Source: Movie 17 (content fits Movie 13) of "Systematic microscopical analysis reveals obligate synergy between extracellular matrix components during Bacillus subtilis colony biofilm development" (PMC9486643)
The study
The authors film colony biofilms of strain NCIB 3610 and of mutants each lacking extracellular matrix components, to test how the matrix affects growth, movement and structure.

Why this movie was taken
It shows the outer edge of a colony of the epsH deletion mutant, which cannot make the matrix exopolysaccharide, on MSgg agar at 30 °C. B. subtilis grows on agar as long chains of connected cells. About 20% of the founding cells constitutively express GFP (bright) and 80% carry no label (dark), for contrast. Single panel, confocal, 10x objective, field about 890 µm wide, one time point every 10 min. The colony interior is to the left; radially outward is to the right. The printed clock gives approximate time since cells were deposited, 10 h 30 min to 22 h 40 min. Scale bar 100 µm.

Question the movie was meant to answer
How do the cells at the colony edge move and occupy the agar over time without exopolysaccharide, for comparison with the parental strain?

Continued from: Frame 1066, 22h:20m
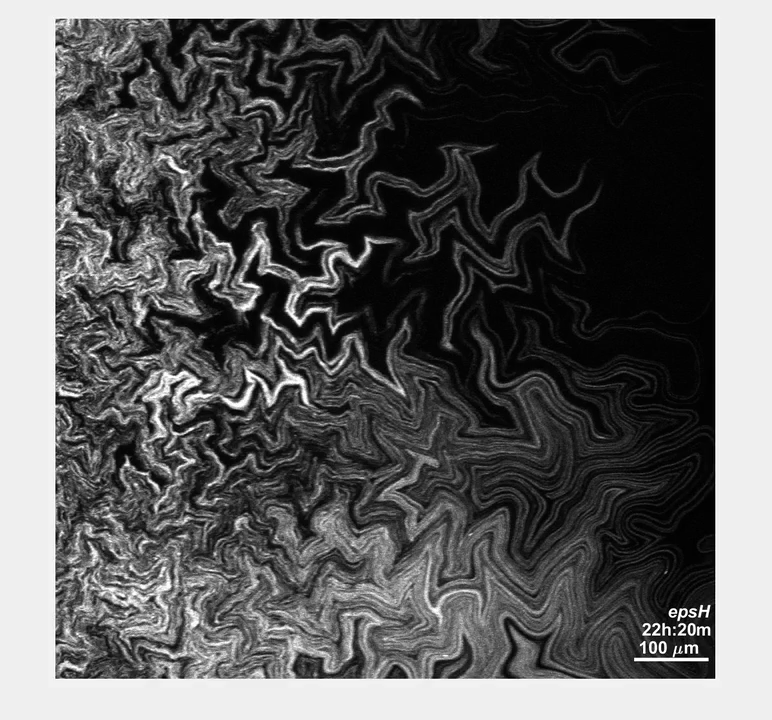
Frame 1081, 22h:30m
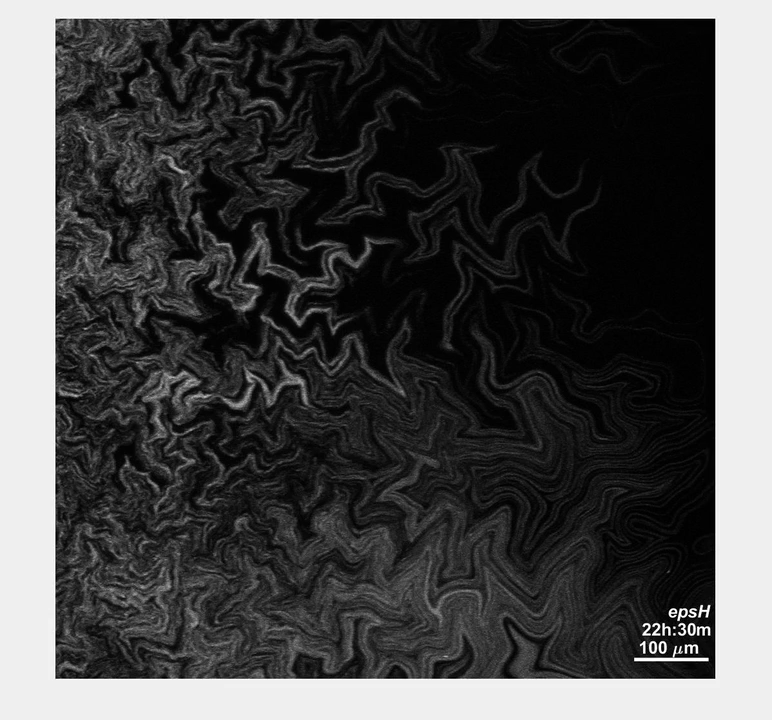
The *epsH* mutant's rim probably keeps spreading by chain growth, with no new behaviour in these 10 minutes. The outermost thin loop and the pointed upper shoulder below it shift outward by roughly 10 µm, consistent with their recent pace of about 1 µm/min, although both are now faint. The upper finger's tips barely move and its V-folds persist, so any lengthening there still adds little to outward spread.

The older chains keep their folds bend for bend, as expected if they are held by neighbours and friction, growing little, or both. GFP signal falls in old folds and young strands alike without rearrangement, again fitting an imaging fluctuation better than lost expression or death. The sparse strands near the upper border almost vanish with it, so their fading does not show that chains retreated, and the colony's true edge is underestimated here.

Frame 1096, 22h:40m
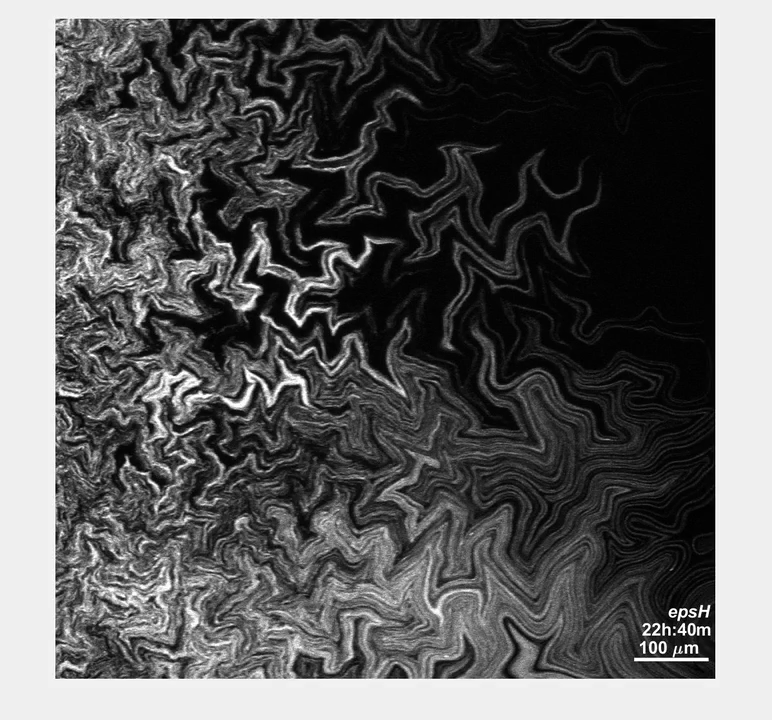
The *epsH* mutant's rim appears to keep spreading by chain growth, with no new behaviour in these 10 minutes. The outermost thin loop and the pointed shoulder below it now run into the field edge, so their speed can no longer be followed. The upper finger's tips shift only a few micrometres, and older folds match bend for bend, so any growth there still produces little displacement.

GFP signal rises in old and young chains together, another imaging fluctuation. Beneath these swings lies a lasting change: stationary inner folds are now roughly 1.6 times as bright as in comparably bright frames near 14 h 50 min, while young strands just behind the rim did not brighten steadily for as long as they could be followed. GFP or cell layers have therefore probably built up in place behind the rim. Sparse strands near the upper border reappear almost where they were, including a faint V-shaped fold, so those chains had not retreated and lie within an unlabelled layer.

Over the 12 hours, chains without exopolysaccharide stayed largely aligned, folded repeatedly and moved outward mainly within about 100 µm of the front. Whether exopolysaccharide changes this spreading needs the parental movie.

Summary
Without exopolysaccharide, this *B. subtilis* edge spreads as a sheet of linked cell chains that lengthen, buckle and push folds onto fresh agar. At 10 h 30 min, aligned chains already lead with looped hairpins. Both the labelled loops and the faint dark outline of the whole cell layer advance at about 1 µm/min for as long as they can be followed, reaching about 1.5 µm/min in the lower lobes between 17 h 40 min and 19 h 50 min. Outward movement is fastest at the front and largely lost within about 100 µm behind it; older folds barely move. Between 13 h 50 min and 16 h, rounded loops become horns, cusps and zigzags, where unlabelled chains fill the dark gaps and probably squeeze them. Around 19 h 20 min, chains in the lower lobes straighten radially; by about 20 h 50 min those behind the front have buckled. By about 21 h, two shoulders meet and seal a pocket of bare agar, which fills by 22 h 40 min. Sudden, field-wide GFP changes are best read as imaging fluctuations.

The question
The movie answers much of the mutant's side. *epsH* cells occupy agar by growing and folding as connected chains, with fast displacement at the rim and little behind it. The frames at 10 h 30 min, 16 h 0 min and 19 h 30 min show the steady advance and the change from loops to cusps. Those at 19 h 30 min, 21 h 40 min and 22 h 40 min show matching inner folds behind a moving, rebuckling rim. Single cells are not resolved, so division and cell speeds remain unknown. In the same series, *tapA* and *tapA tasA* edges, which lack fibre proteins but keep the exopolysaccharide genes, advance two to four times faster (about 2-3.5 µm/min between 11 h 20 min and 15 h 30 min). This fits a spreading role for exopolysaccharide, but these are other mutants and one movie each; the parental edge was not compared.

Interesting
1. Labelled tips are held in cusps at stalled notches. Open notches form between unlabelled lobes, and the upper finger ends at such a base while the lobes on both sides gain about 90 µm. The position is clear; whether the notch base holds the lineage or the lineage's slow growth makes the notch is open. Labelling both founder populations would test it.

2. Radial straightening in the lower lobes (about 19 h 20 min) precedes zigzags (about 20 h 50 min). Chains may be stretched by the advancing front, then compressed as they keep elongating. I am confident of the order in these lobes, moderately of the mechanics. Mapping strain, also in mutants that do not chain, would test it.

3. Inner folds that no longer move keep brightening, by roughly 1.6 times from 14 h 50 min to 22 h 40 min, while strands just behind the rim do not brighten steadily. A global fluctuation cannot explain this. Chains may stack behind a thin rim, or GFP may accumulate in slowly growing cells; focus could also contribute. The rise is clear, its cause open. Confocal z-stacks and a growth reporter would separate these, and would show whether near-stasis reflects friction, starvation or both.

